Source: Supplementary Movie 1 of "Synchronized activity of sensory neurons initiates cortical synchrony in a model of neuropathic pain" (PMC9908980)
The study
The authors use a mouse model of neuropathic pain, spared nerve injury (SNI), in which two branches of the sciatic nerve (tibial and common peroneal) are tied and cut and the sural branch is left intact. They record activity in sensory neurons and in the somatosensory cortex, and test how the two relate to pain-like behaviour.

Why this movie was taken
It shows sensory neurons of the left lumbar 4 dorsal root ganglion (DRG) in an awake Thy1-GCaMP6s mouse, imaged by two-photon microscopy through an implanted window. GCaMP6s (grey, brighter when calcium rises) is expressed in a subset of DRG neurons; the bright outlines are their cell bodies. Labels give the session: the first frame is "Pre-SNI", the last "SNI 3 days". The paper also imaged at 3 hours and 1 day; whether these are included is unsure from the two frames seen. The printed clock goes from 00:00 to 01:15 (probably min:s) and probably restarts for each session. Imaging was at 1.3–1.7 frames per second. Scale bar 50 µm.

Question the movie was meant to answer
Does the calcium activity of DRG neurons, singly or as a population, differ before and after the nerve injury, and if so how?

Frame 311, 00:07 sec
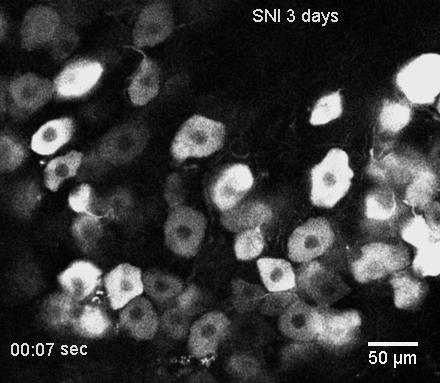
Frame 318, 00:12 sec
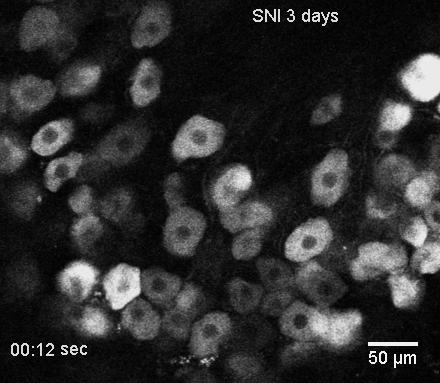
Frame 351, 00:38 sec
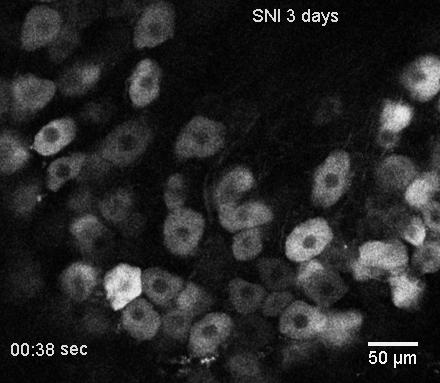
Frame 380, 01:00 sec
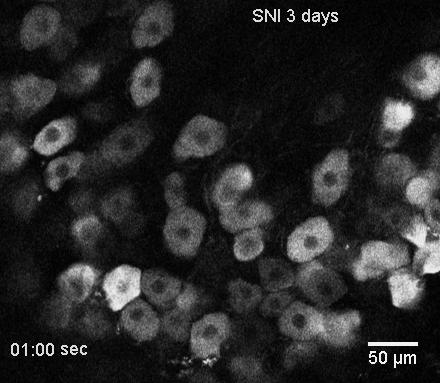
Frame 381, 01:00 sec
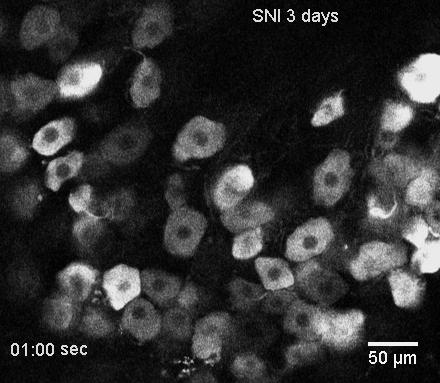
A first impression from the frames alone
The same neurons recover within seconds after the first group event but hold a plateau of 13 s or more after the second. Seen: the polygonal soma, the upper pair cell and the central soma brighten in the first event, and the first two are back to moderate by about frames 318–320. After the second event they stay saturated or bright from frame 383. The upper pair cell, polygonal soma and lobed soma remain near saturation at frame 400. The far-side soma, whose nucleus is clear again by about 68 s, and the lower pair cell do fade. Inference: a similar trigger switched these cells into an afterdischarge or plateau state the second time. Persistent sodium or calcium currents, calcium-store release or wind-up could cause this. Such self-sustained firing could outlast the shared drive and relate to spontaneous pain.

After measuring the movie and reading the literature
Second group burst leaves some sensory neurons lit
In one mouse, about eight sensory neurons stayed bright for at least 10 to 13 seconds after the second of two shared bursts three days after nerve injury, having mostly dimmed within seconds of the first, but whether they kept firing on their own or kept receiving input was not tested.

What is missing comes first: no nerve block, electrical record, movement record or second SNI movie exists here, so the cause of the sustained brightness is untested.

What is seen is solid but small. At 3 days the field fires together twice, at frames 309 and 381. Late brightness above 0.6 of peak follows the second event in 16 of 48 spots and the first in none; by eye, about eight somata. Across six group events measured, it follows one. The polygonal soma peaks at 201 and is at 123 by frame 319 (base 63), but holds 218-228 from 383 to the end. The display clips at 234, yet clip-free pixels hold 0.57-0.87 of peak in the four named cells after the second event against 0.10-0.36 after the first. The lobed cell is a partial exception, staying raised to about frame 345 after the first event.

Two details are corrected. Frame 320 is a copy of frame 301, so its full recovery is false, though frames 318, 319 and 321 still show decay. The far-side soma does not really fade, although its second peak was the smaller.

The second event was organised differently. Of 15 spots starting at 382-383, 11 persist; of 16 starting earlier, 2 do. Spots share somata and the split was made after viewing. A second wave came at 390-392: strong in 8 of 77 spots, with a step in the upper-pair cell and a renewed rise in clip-free pixels of the polygonal and central cells. Prolonged or renewed input therefore explains the data at least as well as a self-sustained state; lobed and far-side cells show little of the wave. Movement is possible, since image match drops at 312 and 382. Focus change is unlikely as the sole cause. Sustained brightness is not specific to injury: a soma at the upper-left position was mostly clipped before injury, and a sham trace has a long raised stretch.

The source paper's Fig. 2b plots a larger, longer second event with after-peaks in the same cells, without a plateau this long. Earlier awake DRG imaging reported prolonged elevation after formalin. What remains new is the contrast between two successive spontaneous group events in the same neurons: one pair, one mouse. The movie ends during the plateau.

The deciding test is longer unsaturated imaging with movement tracking, and conduction block during a plateau: continued input predicts collapse, a self-sustained somatic state predicts persistence.

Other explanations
1. INTRINSIC AFTERDISCHARGE OR PLATEAU, the first reader's idea (about 20%). For: fairly smooth far-side plateau that follows a smaller peak than the first; persistent sodium current reported in injured DRG neurons (PMC3081829, abstract only). Against: the two events recruit cells differently; re-brightening at 391 in several cells. Decisive test not possible here: block conduction during a plateau.

2. LARGER CALCIUM LOAD, SLOW CLEARANCE OR INDICATOR SATURATION (about 15%). For: central and polygonal cells at or near the clip; slow indicator. Against: clip-free pixels hold 0.57-0.87 of peak in the four named cells; far-side cell is smaller yet longer; upper-pair cell re-rises. Cannot be excluded in central and lobed cells.

3. EVENT- OR INJURY-INDEPENDENT SUSTAINED BRIGHTNESS (about 10%). For: a soma at the upper-left position was mostly clipped throughout Pre-SNI, 3 h and 1 day (median 100, 75 and 92% of central pixels), so this position can be bright before injury; one sham trace at 3 days has a long raised stretch. Against: rise starts with the group event in about 8 somata. Cell identity across sessions is unproven.

4. FOCUS, GAIN OR REGISTRATION (about 5%). For: image match falls at 382 (median 0.91, lowest patch 0.63) and stays slightly lower afterwards (0.97 v 0.99); three copied frames; up to 1.39 of base in one 'non-responder' patch. Against: median non-responder 1.02-1.04, residual shift about 0.1 px; reference bright soma 188-198.

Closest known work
NEAREST, OPENED: PMC6625980 (passages), awake DRG imaging, same method. After plantar formalin 138 of 177 activated neurons show a prolonged calcium rise after the initial one; spontaneous transients last 5.8 +/- 0.4 s. SAME: prolonged elevation in awake DRG neurons. LEFT AS NEW: the contrast between two successive spontaneous group events in the same neurons after nerve injury, seen once in one mouse. It also excluded struggling segments and used StackReg.

PMC12140901 (passages opened): clustered firing after nerve injury triggered by vessel motion and Piezo2. SAME: spontaneous group activation after injury. DIFFERENT: no cell-by-cell recovery comparison in the passages read.

NOT OPENED (abstract opening only): PMC3081829, persistent sodium current in injured DRG neurons; PMC11017743, spontaneous L4 DRG calcium activity in inflammation. Zheng et al. on cluster firing, cited by the source, was not read and could report event durations.

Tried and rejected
- Clipping as full cause: rejected by clip-free pixels, with the neighbour caveat.
- Splice at frame 320: one replaced frame, not a join, because traces run on from 319 to 321.
- Focus or brightness change as sole cause: non-responders nearly stable after 385.
- Spill making the far-side plateau: surrounding background flat, but the nucleus brightens too, so some out-of-focus or filling light is present.
- Repeat in ATP movie and 1-day event: none; the same kind of measure finds the 3-day plateaus.
- My earlier statement that the polygonal plateau is smooth: withdrawn; its clip-free pixels rise again at 390.
- Scripts in checks stopped on coding errors; missing parts rerun in a check.
- Patch motion near responders is unreliable, since brightening shifts the match.

